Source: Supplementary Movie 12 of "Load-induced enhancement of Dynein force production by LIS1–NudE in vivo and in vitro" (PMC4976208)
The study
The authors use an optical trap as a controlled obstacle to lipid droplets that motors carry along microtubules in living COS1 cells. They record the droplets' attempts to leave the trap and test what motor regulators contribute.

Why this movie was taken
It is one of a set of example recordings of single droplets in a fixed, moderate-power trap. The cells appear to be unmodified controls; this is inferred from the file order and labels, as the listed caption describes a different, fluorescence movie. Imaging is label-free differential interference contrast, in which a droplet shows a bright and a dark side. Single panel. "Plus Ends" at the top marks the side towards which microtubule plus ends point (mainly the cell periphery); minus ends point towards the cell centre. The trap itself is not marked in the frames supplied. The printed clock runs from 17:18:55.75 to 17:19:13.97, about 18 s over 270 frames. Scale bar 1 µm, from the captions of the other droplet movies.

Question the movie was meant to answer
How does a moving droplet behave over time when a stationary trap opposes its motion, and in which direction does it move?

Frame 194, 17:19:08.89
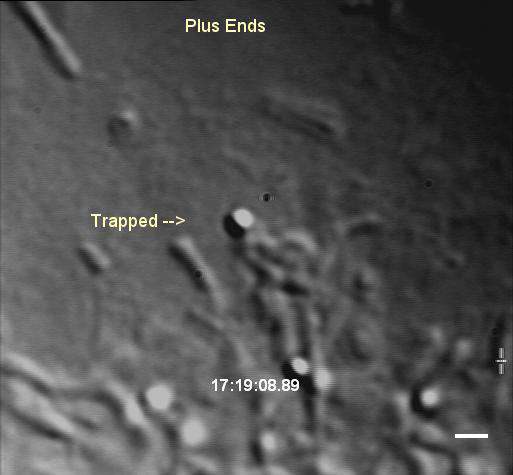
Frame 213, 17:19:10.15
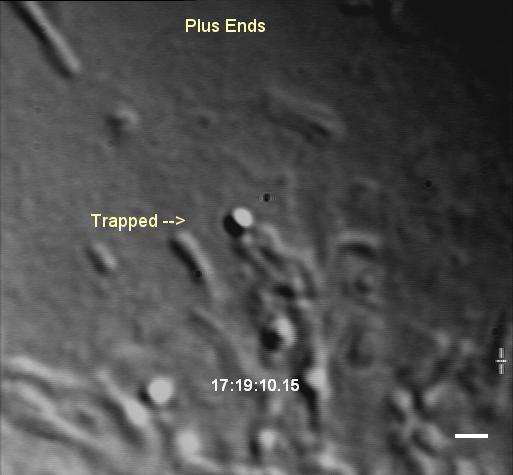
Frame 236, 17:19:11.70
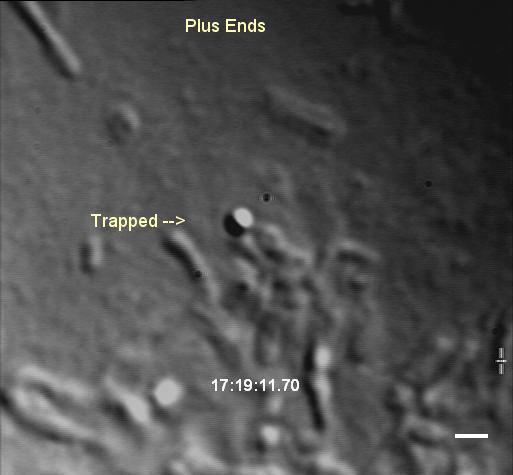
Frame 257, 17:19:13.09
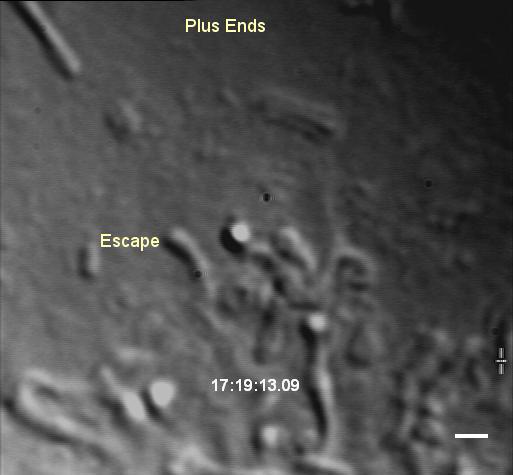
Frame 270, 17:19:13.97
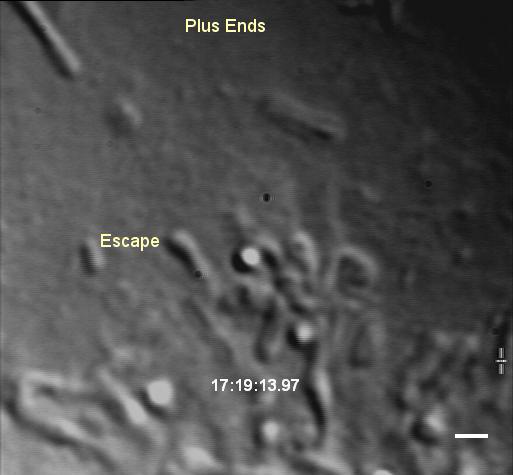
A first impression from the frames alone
A ring-like organelle beside the trapped droplet gives way to wavy strands that seem to end on the droplet, and a curved strand is beside it during escape. Seen: a ring-shaped outline lies beside the trapped droplet until about 08.3. By 08.83–09.30 it is replaced by wavy strands reaching the droplet's flank, and at 13.44 the escaping droplet sits at the end of a curved bright strand. The small plus-ward displacement ends at about 08.76, during this change. Inference: a mitochondrion or ER tubule may uncoil or be pulled straight while in contact with the droplet. Such a tether would add an elastic load to the trap and could explain the leans, the sideways bend in the exit and the final 0.3 µm slip-back. Droplet contacts with ER and mitochondria are well known, but DIC cannot distinguish contact from overlap.

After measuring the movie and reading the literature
A thread follows an escaping fat droplet
In one recorded escape, a thread-like organelle touching a laser-trapped fat droplet kept its end at the droplet and bowed like a slack cord, so it is probably attached, but it does not seem to be what held the droplet back.

Whether the strand is attached, what it is and what force it carries could not be tested: that needs labels, depth and a trap moved sideways. What follows rests on one escape here and one partly similar case in five other movies.

The first reader saw a ring beside the trapped droplet give way to wavy strands ending on it, and proposed an elastic tether loading the trap. The structures are real, but the contact is not new: a strand reaches the droplet's inward flank from the first frame, before trapping, and throughout. A dark thread trailed the droplet on its earlier 0.74 µm plus-ward run. The ring fades while another filament sweeps across it, so uncoiling cannot be told from overlap.

The strongest evidence is the escape. From frame 253 to 270 the droplet's distance to a fixed end falls from 1.79 to 1.00 µm while the traced strand only shortens from 1.80 to 1.56 µm, going from straight to bowed. The result holds for six choices of fixed end. The same droplet positions traced on the frozen earlier image lose the strand for four ends, and separate less clearly for two; an older frozen image lets the tracer follow a neighbour. So the strand really changes shape with the droplet, but pushing or shared transport remain open.

Movie 10 gives a related case. A rod on the plus side of the droplet spans 2.70 µm, 1.2 µm in the trap, and 2.89 µm after escape, with its outer end near a landmark and little continuing beyond the droplet. However, during escape a dark gap opens and the rod fills only 83-93% of the span, so it lags rather than being plainly pulled. Movies 3, 9, 13 and 16 showed nothing obvious on overview.

The load claim fails in the main movie. The strand's fixed end is inward, so escape slackens it. The 0.31 µm slip-back begins with the strand bowed and the span hardly changes. The lean said to end with the ring change is 30-60 nm and recurs without it.

The parts of the paper I opened do not report this. They say droplets undisturbed by other organelles were analysed and raise elastic tethers only for membrane-bound vesicles. Trap tests of organelle tethers are known. These examples do not threaten the paper's averages or its cell-free result.

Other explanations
R1. Overlap at another depth, no contact (about 0.15). For: DIC has no depth; a second filament crosses the ring; tracing can lock to a neighbour. Against: the bowing in step with the droplet and the frozen-frame control.
R2. The droplet pushes an unattached strand, or both follow the same motors or track (about 0.15). For: bowing at constant length is what a pushed rod does; in Movie 10 the rod lags behind a gap during escape, as independent or shared transport could give. Against: a thread trailed behind the droplet in frames 1-15.
R3. Tether tension causes leans, bent exit and slip-back (about 0.1). Against: wrong geometry, bowed strand at constant span during slip-back, lean recurs without the ring change. Bending stiffness of the arch is not excluded.
R4. The ring uncoils into the strands (about 0.3). Gradual change allows it; overlap by the sweeping filament explains it equally.
R5. A microtubule seen directly (under 0.05): too wide and high in contrast (inference).

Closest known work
Nearest opened: PMC4976208 (source): raises elastic membrane tethers for vesicles and treats droplets as free of them; does not report the strand.
PMC4809892 (opened, keyword passages only): review of optical tweezers for membrane-contact tethers; cites peroxisome-chloroplast tethering in tobacco (Gao et al. 2016, not opened). Same: a trap exposes organelle tethers. Differs: other organelles, deliberate pulling.
Left as new: a strand that keeps its end at a lipid droplet and bows during a motor-driven escape, in one droplet.
Abstracts only: PMC10582609 (droplet-mitochondria reversible contacts), PMC6389287 (VPS13A and droplet motility), PMC6013701 (mitochondria retract during transport), PMC11318672 (mitochondria hitchhike on ER), PMC6335402 (force-adaptation follow-up), PMC9527339 (motor-driven droplet interactions). The last two could not be read in full.

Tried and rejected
First tracking locked onto the ring and was discarded. DIC integration produced streaks along the shear axis. First Movie 10 tracking failed across a stage move; redone with re-registration, match 0.97. Traces before frame 247 jump strands. The first Movie 10 length measure failed at frame 1 and from 216; the redone one covers these frames but measures span to the droplet, overstating rod length where there is a gap. Rod width was 9-12 px throughout, too coarse to test stretching at constant volume. The rim-contact test is confounded by DIC shading. No repeated frames; the stage move is at frames 15-19.

